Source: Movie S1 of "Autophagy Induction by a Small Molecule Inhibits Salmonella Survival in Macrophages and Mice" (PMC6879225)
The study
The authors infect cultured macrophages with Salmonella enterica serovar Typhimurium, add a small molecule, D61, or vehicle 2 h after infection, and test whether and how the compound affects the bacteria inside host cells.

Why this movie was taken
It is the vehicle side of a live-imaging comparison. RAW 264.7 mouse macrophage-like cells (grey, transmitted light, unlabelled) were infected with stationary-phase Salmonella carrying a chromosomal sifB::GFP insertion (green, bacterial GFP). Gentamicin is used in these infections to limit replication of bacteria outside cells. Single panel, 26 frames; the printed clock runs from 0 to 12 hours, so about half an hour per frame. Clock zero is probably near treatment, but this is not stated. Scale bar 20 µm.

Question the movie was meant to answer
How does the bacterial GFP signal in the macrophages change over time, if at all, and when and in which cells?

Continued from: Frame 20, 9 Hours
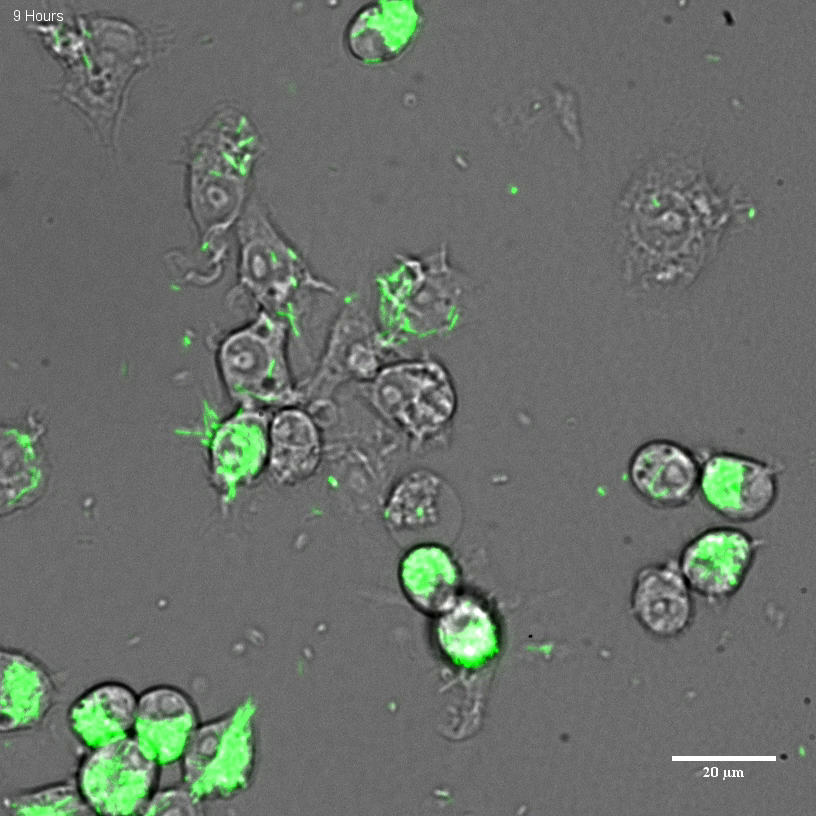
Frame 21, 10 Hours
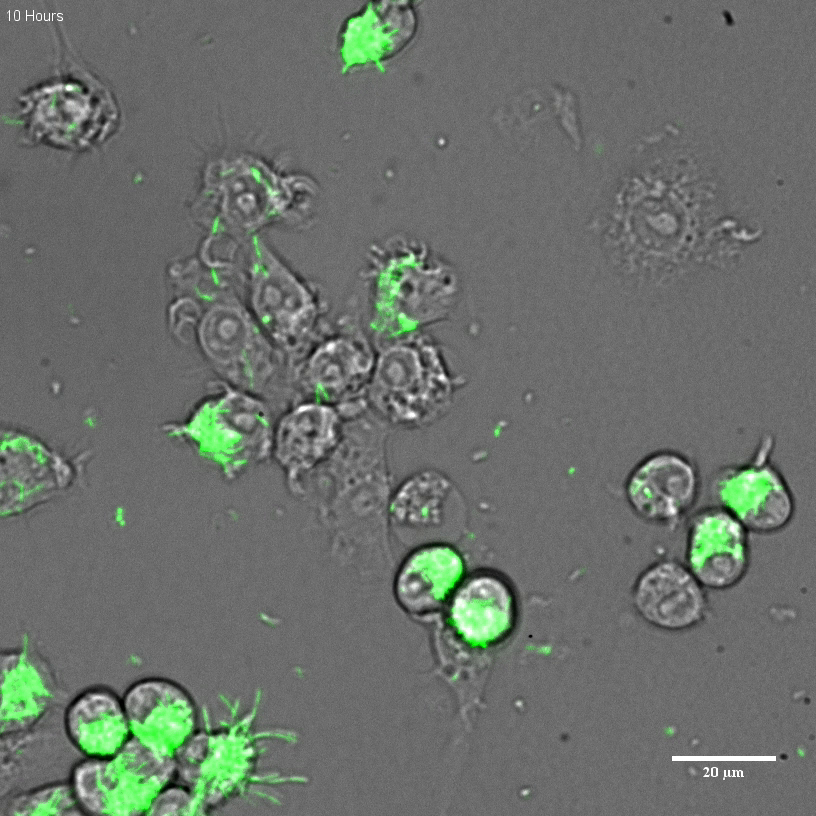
The most heavily loaded Salmonella hosts are holding their bacteria, but one in the lower group may be at risk. This macrophage contracts from a tapered shape into a compact mass, and GFP-positive rods or chains now radiate up to about 10 µm beyond it. They are probably bacteria trapped in retraction fibres left on the substrate as the cell body pulled in. Early rupture or attachment outside is possible, but the core is still dense and the bacteria have not scattered. The packed cell at the top shows shorter spikes like these.

On the right, one host's dispersed bacteria gather beside its now-clear nucleus, probably through turning or vacuole clustering. It touches its loaded neighbour, while the adjoining GFP-negative cell stays negative despite contact. The ruffled central host likewise gathers its rim bacteria to one side.

The spread macrophage has lost both GFP spots, so my suggestion that it captured a bacterium now looks unlikely; they were probably overlying or loosely attached.

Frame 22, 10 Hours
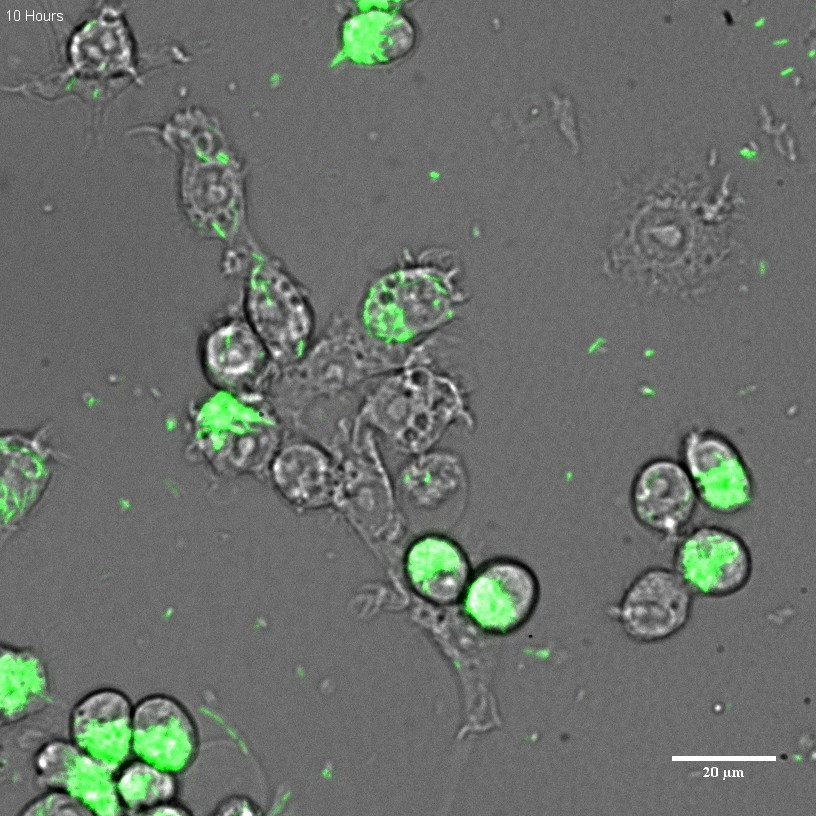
A heavily loaded lower-group macrophage has probably ruptured, the first likely loss of a packed host. The cell with radiating rods is no longer recognisable, and GFP in the lower group falls by roughly a quarter. A faint balloon-like outline, long GFP-positive rods or chains and a granular remnant now lie where it was, resembling the blebbed cell's pale membrane. That weakens my preference for simple retraction. Pyroptosis or another lytic death could do this, but the cell may instead have moved beneath its neighbours or partly left view. More GFP-positive bacteria lie on bare substrate, especially around the spread macrophage; they could have been released or drifted in.

Other packed hosts stay sharply outlined. On the right, however, the less infected daughter of the 5-hour division has dimmed steadily since about 7 hours, to about a third of its 5-hour signal, while its packed sister gains. Rods in the blebbed cell have not dimmed in the same way, so bleaching is a poor explanation. This daughter may be restricting or killing its bacteria, or they may have reduced sifB expression.

The ruffled central host rounds up, its bacteria spreading among clear vacuoles; its GFP is now about twice its 8-hour level.

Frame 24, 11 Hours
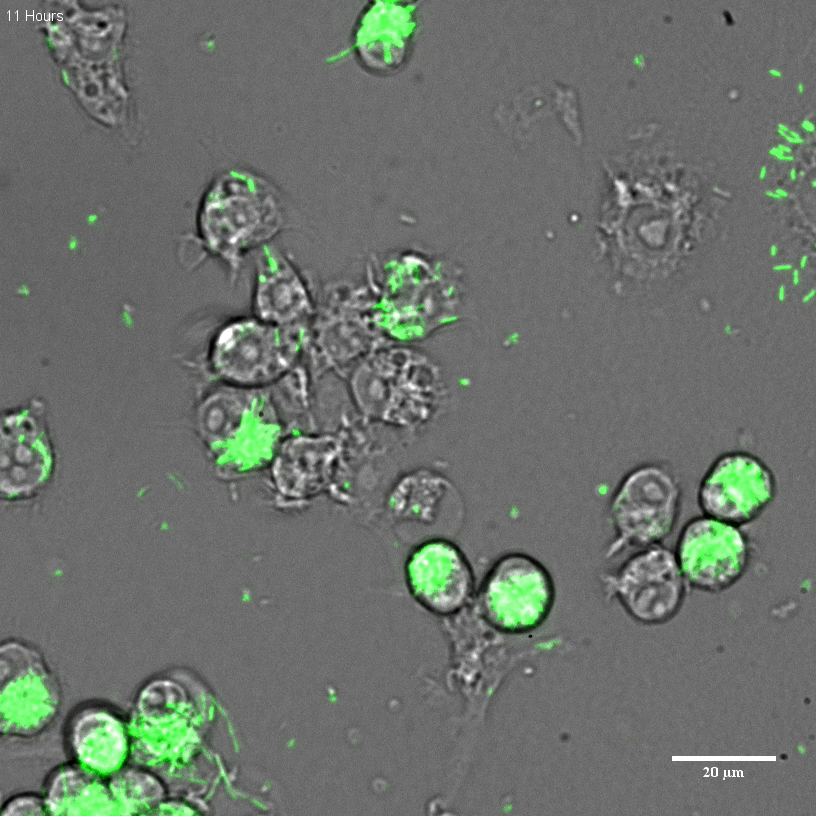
A second packed macrophage in the lower group is probably failing. Half an hour earlier it was sharply rounded, but now its dark rim is gone, a pale balloon-like outline surrounds it, and its Salmonella loosen from a compact mass into separate rods near the filaments left by the first lost host. This looks like membrane failure with the bacteria still held by a remnant, although sudden flattening could look similar. Other packed hosts, including the pair near the blebbed cell and the right-hand pair, keep their outlines and loads, with their masses shifting as the cells turn.

A very flat macrophage enters from the right with many separate GFP-positive rods around its periphery, touches the spread cell, then withdraws. The spread cell stays GFP-negative, giving no sign of transfer. Some rods I placed on bare substrate at that edge may have been in or under this cell's thin leading margin, which weakens the case for release.

In the central cluster, the bacterial mass swings to the other side of its host's nucleus without clear gain.

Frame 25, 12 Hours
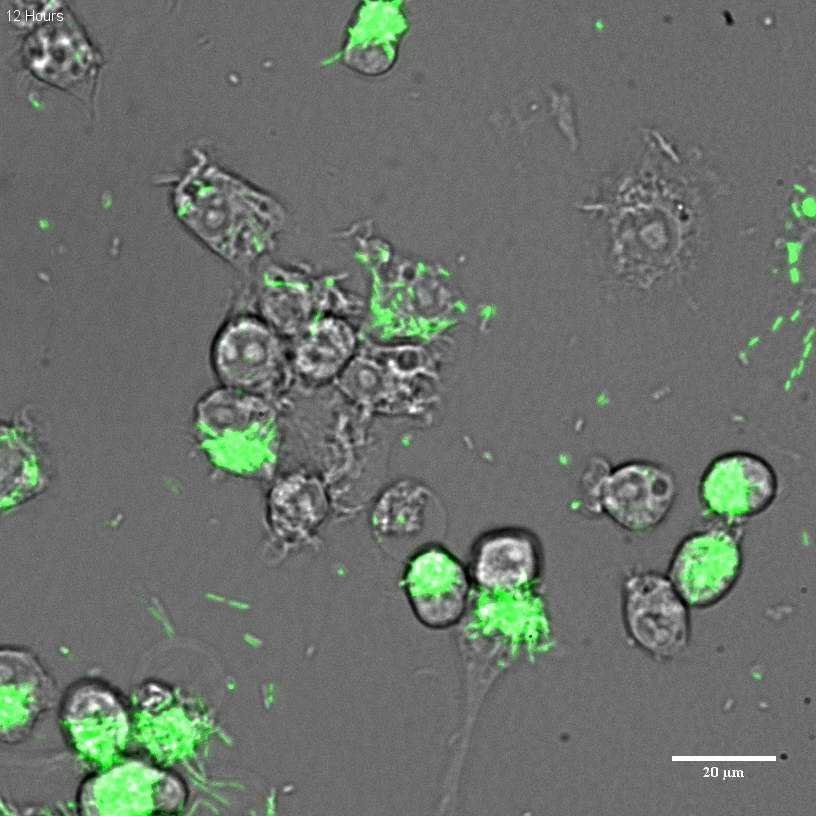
Salmonella in the packed hosts are now losing containment more often than they are being cleared. In the lower group, the macrophage I thought was failing has no sharp rim, and its bacteria radiate as loose rods beneath a faint, wider balloon-like outline, making membrane rupture more likely than flattening.

The right-hand daughter near the blebbed cell may be next. Its contained GFP-positive mass is replaced by a splayed cluster of rods beside a rounded, GFP-free body. The host may have ruptured on one side, expelled its bacteria, or pulled its cell body away while they stayed in a flattened part. The tailed macrophage underneath could also be involved, so death is unproven. Its sister and the right-hand pair keep sharp rims and dense, one-sided loads.

The ruffled central host spreads and disperses its rods without clear gain, while the spread macrophage stays GFP-negative. Several long GFP-positive rods now lie on bare substrate beside the lower group, as expected if failing hosts release bacteria. Non-fluorescent rods are also common there, but no more so than in mid-movie, so they need not come from these hosts.

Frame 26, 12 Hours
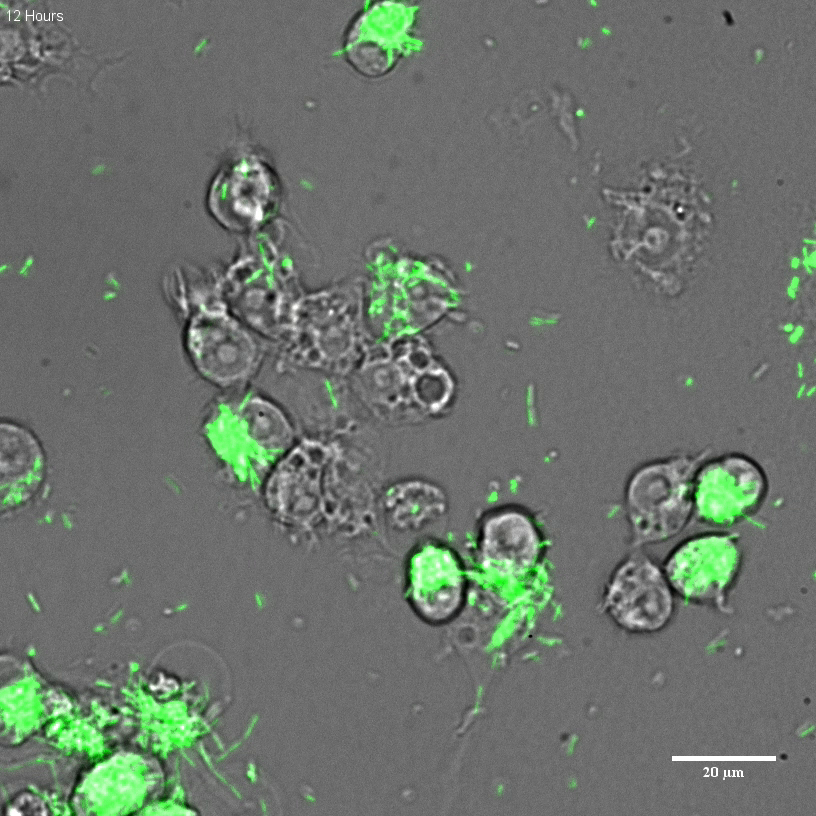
Salmonella have probably lost a third packed host in the lower group, so among the heavily loaded cells bacterial release is now outpacing any visible clearance. The rounded macrophage beside the earlier ruptured remnant has lost its sharp rim, leaving loosened GFP-positive rods around granular debris. The large host below remains densely filled.

Near the blebbed cell, the doubtful daughter's bacteria separate further and trail along the flat tail, while the GFP-free rounded body keeps a firm outline. That makes collapse of the whole rounded cell less likely; a ruptured part or the tailed cell underneath could have held them.

GFP-positive rods are now more widespread on bare substrate, which fits release, although some may have drifted in and retained GFP could keep them bright. The sister and right-hand pair stay packed, while the spread macrophage remains GFP-negative. The dimming daughter on the right ends with about a fifth of its 5-hour signal in faint rods, beside a packed sister whose signal has roughly doubled since 7 hours. Over 12 hours, signal therefore rose strongly in a permissive subset and several of those hosts probably died, while other macrophages stayed sparse or negative and at least one lost most of its signal.

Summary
Macrophages engulf Salmonella into vacuoles. From other work, acidity and scarce nutrients there switch on SPI-2 genes, including sifB, so GFP reports both bacterial number and sifB expression. At 0 hours most infected hosts held from a few to about ten rods, and some macrophages held none. By 2 hours the host beside the blebbed cell had a dense mass, and by 4–5 hours several lower-group and right-hand hosts were filling. Bacteria probably replicated and kept expressing sifB in these permissive cells; a central-cluster host became packed later, from about 7 hours. Others stayed sparse or GFP-negative, and one moderately infected daughter cell on the right dimmed from 7 hours on. Packed hosts moved and turned, shifting their bacteria around the nucleus, and at least two probably divided at about 7–8 hours, passing bacteria to both daughters. Loads in the earliest packed hosts then largely held to about 10 hours. From 10 to 12 hours, probably three packed lower-group hosts lost their sharp rims, leaving loose rods and balloon-like outlines. Lytic death is likely but was not measured.

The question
Bacterial GFP signal increases strongly, about 11-fold across the field including hosts that entered, but only in a subset of macrophages. Comparing 0 with 5 hours shows the rise beside the blebbed cell and in the lower and right-hand groups; the frames at 8 and 10 hours show dense loads persisting. The uppermost central host gains to 5 hours, dips by 7–8 hours, then reaches about twice its 5-hour signal by 12 hours. The spread macrophage shows no convincing infection at any time. At 12 hours, rods around failing hosts indicate probable release. I saw no clear clearance in a packed host, but the dimming daughter fell to about a fifth of its 5-hour signal. The movie answers the question clearly for timing and which cells, but only partly for cause, because GFP mixes bacterial number with expression. In the companion movie the same measure starts at a similar level and rises only about 1.3-fold, which fits this one being the vehicle side. One field each, with treatment unlabelled in the frames, cannot show how D61 would act.

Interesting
1. Packed macrophages probably divide and give both daughters many bacteria, whereas sparse hosts may divide them unequally. Division could expand infection without reinvasion. I am fairly confident; a nuclear label with lineage tracking and bacterial counts per daughter would test it.

2. Sister macrophages can diverge. After the right-hand division at 4–5 hours, one daughter stays packed and roughly doubles its signal from 7 to 12 hours, while the other, which inherited fewer bacteria, loses about four-fifths. Rods in the blebbed cell keep their brightness, so bleaching is unlikely. The dimming host may kill its bacteria, stop their growth, or hold them with sifB off. The split is clear, its cause is not; a constitutive bacterial marker alongside sifB::GFP, plus a replication-dilution reporter, would separate these.

3. Rods or chains radiate up to about 10 µm from a lower-group host at 10 hours, before its probable rupture. They could be bacteria in retraction fibres, escaping bacteria, or filamentous Salmonella. The projections are clear, but I am unsure of their meaning or link to death. Membrane, vacuole (LAMP1) and septum labels with a cell-death dye, imaged every few minutes, would distinguish them.

